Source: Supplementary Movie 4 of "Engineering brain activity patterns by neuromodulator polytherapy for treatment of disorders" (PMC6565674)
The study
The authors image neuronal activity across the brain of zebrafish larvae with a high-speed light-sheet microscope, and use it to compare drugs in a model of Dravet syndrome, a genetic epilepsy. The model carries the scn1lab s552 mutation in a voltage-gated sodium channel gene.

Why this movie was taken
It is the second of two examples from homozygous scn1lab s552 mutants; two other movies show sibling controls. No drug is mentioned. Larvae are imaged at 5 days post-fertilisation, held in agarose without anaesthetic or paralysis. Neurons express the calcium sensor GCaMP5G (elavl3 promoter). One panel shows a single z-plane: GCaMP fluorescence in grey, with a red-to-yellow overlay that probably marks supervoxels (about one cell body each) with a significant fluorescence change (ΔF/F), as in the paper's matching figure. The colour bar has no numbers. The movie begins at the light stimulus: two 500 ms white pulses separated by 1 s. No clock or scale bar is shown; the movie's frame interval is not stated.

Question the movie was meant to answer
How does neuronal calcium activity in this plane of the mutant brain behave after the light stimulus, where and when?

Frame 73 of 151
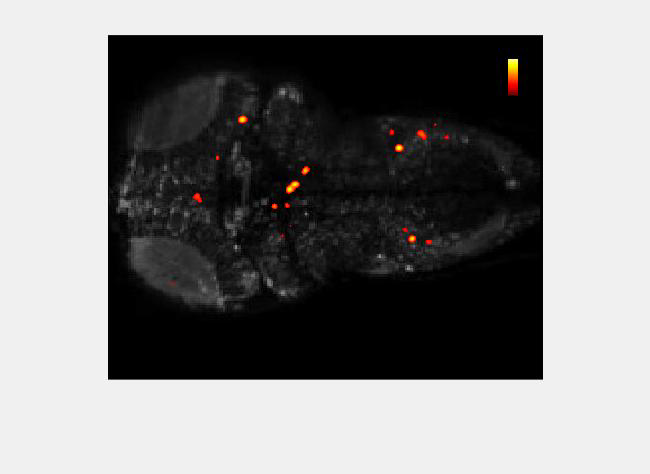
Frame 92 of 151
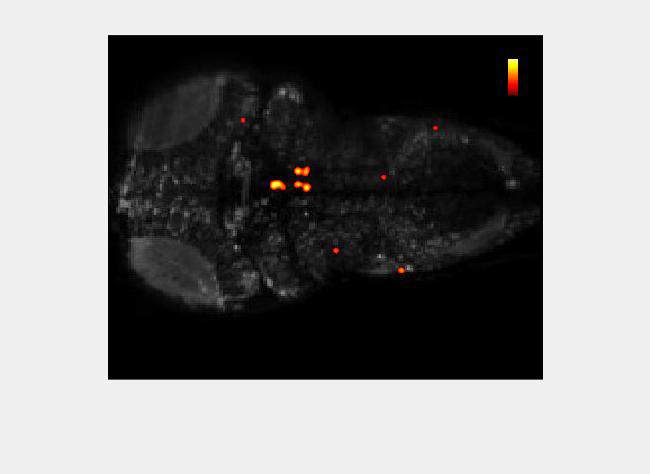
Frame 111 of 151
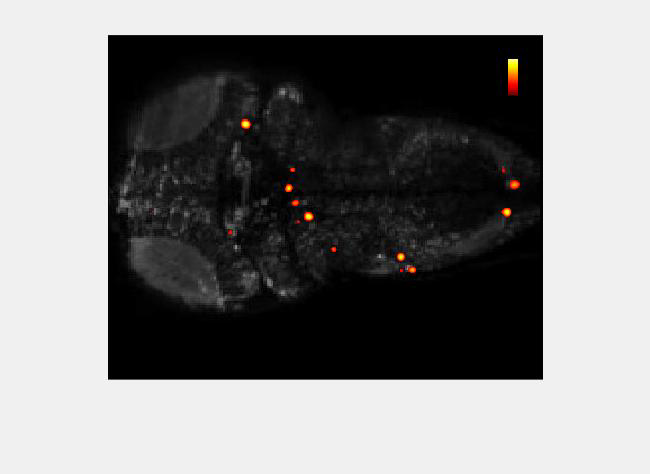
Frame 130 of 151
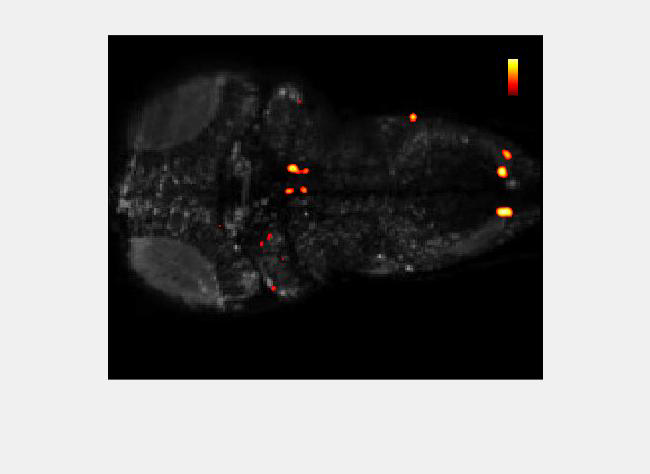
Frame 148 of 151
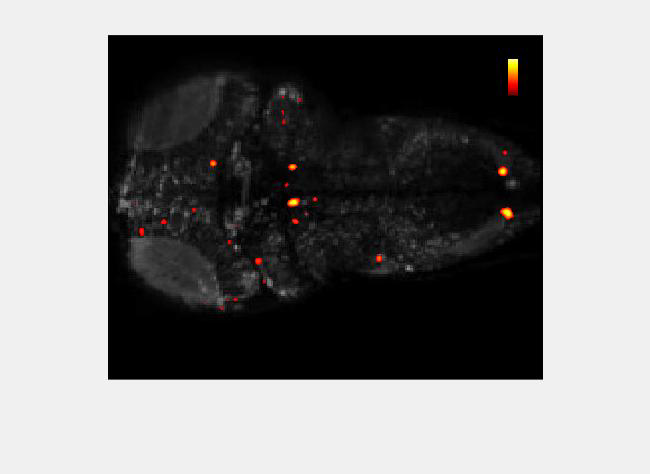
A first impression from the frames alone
The persistent 'border cell' is probably at least three neighbouring cells that take over from one another. Seen: one site stays in one position from frame 61 to 92. At 95 and 99 the signal is elongated and spans that position plus a neighbour farther toward the midline. From 103 to 121 only the neighbour is active. At 138-142 a third site, still closer to the midline, is active; it also appeared beside the first at frame 78. Other cells, such as a lateral hindbrain cell present at frames 1 and 91-95, do not shift, so whole-plane drift up to frame 95 is a poor explanation. This corrects the notes, which read the rebrightening near frame 111 as one cell resuming after a pause. Inference: a small local group passes activity between members through coupling, adaptation or a stepwise change in a shared input.

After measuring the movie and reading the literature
Neighbouring spots, but no proven relay
A spot that looked like one long-active nerve cell in a mutant zebrafish brain is at least two, and probably three, close-by sources lit at different times, but such successions are no more common in the movie than chance predicts, so nothing shows that the cells pass activity to one another.

What cannot be shown comes first: the movie offers only a thresholded overlay, so whether each position is one cell, and whether one drives the next, is untested.

After the light response in this scn1lab mutant, a bright spot at the tectum-cerebellum border stays visible for much of the movie. The first reader proposed that it is at least three neighbours taking turns. The positions are real, in one patch of one fish. The first holds still from frame 55 to 93 while it dims. The signal is then elongated at 94-101, and a second position, 5 pixels nearer the midline, dominates until 121. The third, 11.5 pixels from the first, is lit at 67, 78-80 and 136-144. In its early appearances the first shines beside it unmoved, so these two cannot be one cell displaced.

The first and second are less certain. Two fixed spots describe the transition better than one moving round spot in 8 of 8 frames, but a single elongated spot, with more freedom, does better still in all 8, and a dip between two peaks is visible in only 2. I therefore hold two sources as shown and three as likely.

Whole-plane drift is not the cause. The grey anatomy is a frozen picture and says nothing, but 3 of 3 other spots that could be followed across the step did not share it. Some spots elsewhere jump at other times, in disagreeing directions. A slip confined to this patch, or a redrawn supervoxel, remains possible for the first two positions.

The idea that activity is passed along has little support. The third site fires before the second dominates, and the patch is dark for 14 frames before the third returns. Across the brain, 12 successions between close neighbours were found against 16.4 after shuffling the times; the other mutant (15 against 14.9) and both sibling controls (40 against 37.9; 2 against 2.0) are at chance as well. At the closest spacing the count is 6 against 4.6, also chance. The test is weak: it needed 15 to 20 planted handoffs to notice them, so one genuine relay would escape. The control counts use unique frames only, because both control movies contain repeated stretches; none was found in this movie.

In what I read and viewed, the paper does not show this. Fig. 2b has single stills of what appears to be this fish; Figs 1, 3 and 4 and Supplementary Fig. 6 show apparatus, scores and area connectivity. Local clusters of active neurons are already described in zebrafish epilepsy models, most closely in stxbp1b mutants. What remains is a correction: do not read this patch as one cell resuming after a pause. Raw traces over repeated stimuli would settle the rest.

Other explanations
1. Local relay (about 10%). For: site 2 brightens as site 1 fades, with an elongated transition. Against: site 3 fired beside site 1 before site 2 dominated; 14 dark frames separate 2 and 3; succession rate at chance.
2. One cell displaced, tilting, or lit over a changing part of its body, for sites 1-2 (about 15%). For: gap 5 px against blob FWHM of about 6.6 px, no scale bar, and the better fit of one elongated spot. Against: 3 of 3 other spots did not move with it; site 1 stayed put for 39 frames. Excluded for site 3 by coexistence. A local slip in motion correction cannot be ruled out.
3. Redrawn supervoxel or display threshold, one neuron drawn in two places (about 10%, sites 1-2 only).
4. Whole-plane drift: under 2%.
5. Repeated or spliced frames: none found here; the same test finds repeated stretches in both controls (lag 51 frames in Movie 5, 46 in Movie 6).

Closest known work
Nearest: PMC8184515 (passages opened): stxbp1b mutants, cascades in local clusters of neurons, present in wild type too and larger in mutants. Same: local cluster activity in a genetic zebrafish epilepsy model. Differs: contiguous co-activation measured over many fish, other gene.
PMC6424556 (passages opened): single-neuron tectal ensembles between seizures, spatially localised under PTZ. Differs: drugs, co-activity rather than succession.
PMC7614507 (passages opened): whole-brain avalanches assumed to spread among near neighbours. Differs: PTZ, population statistics.
PMC11049242, PMC6829503: openings only.
Left as new: only this one patch in one scn1lab fish, with successive rather than joint activity, and no evidence of a link.

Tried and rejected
Drift from the grey background: useless, it is frozen. First blob listing cut off near y = 130 and missed sites 1 and 2; redone. First succession counts for the controls (50 and 5) counted repeated stretches twice; redone on unique frames. Two-lobe claim from a check alone: weakened by the elongated-spot fit. Frame interval from the jumps at frames 14 and 46 (32 frames, 1.6 s at 20 Hz against 1.5 s between pulses): no matching pair in the other movies, so no times in seconds. Matching Fig. 2b stills to frames: too coarse. Distances in micrometres: no scale bar.

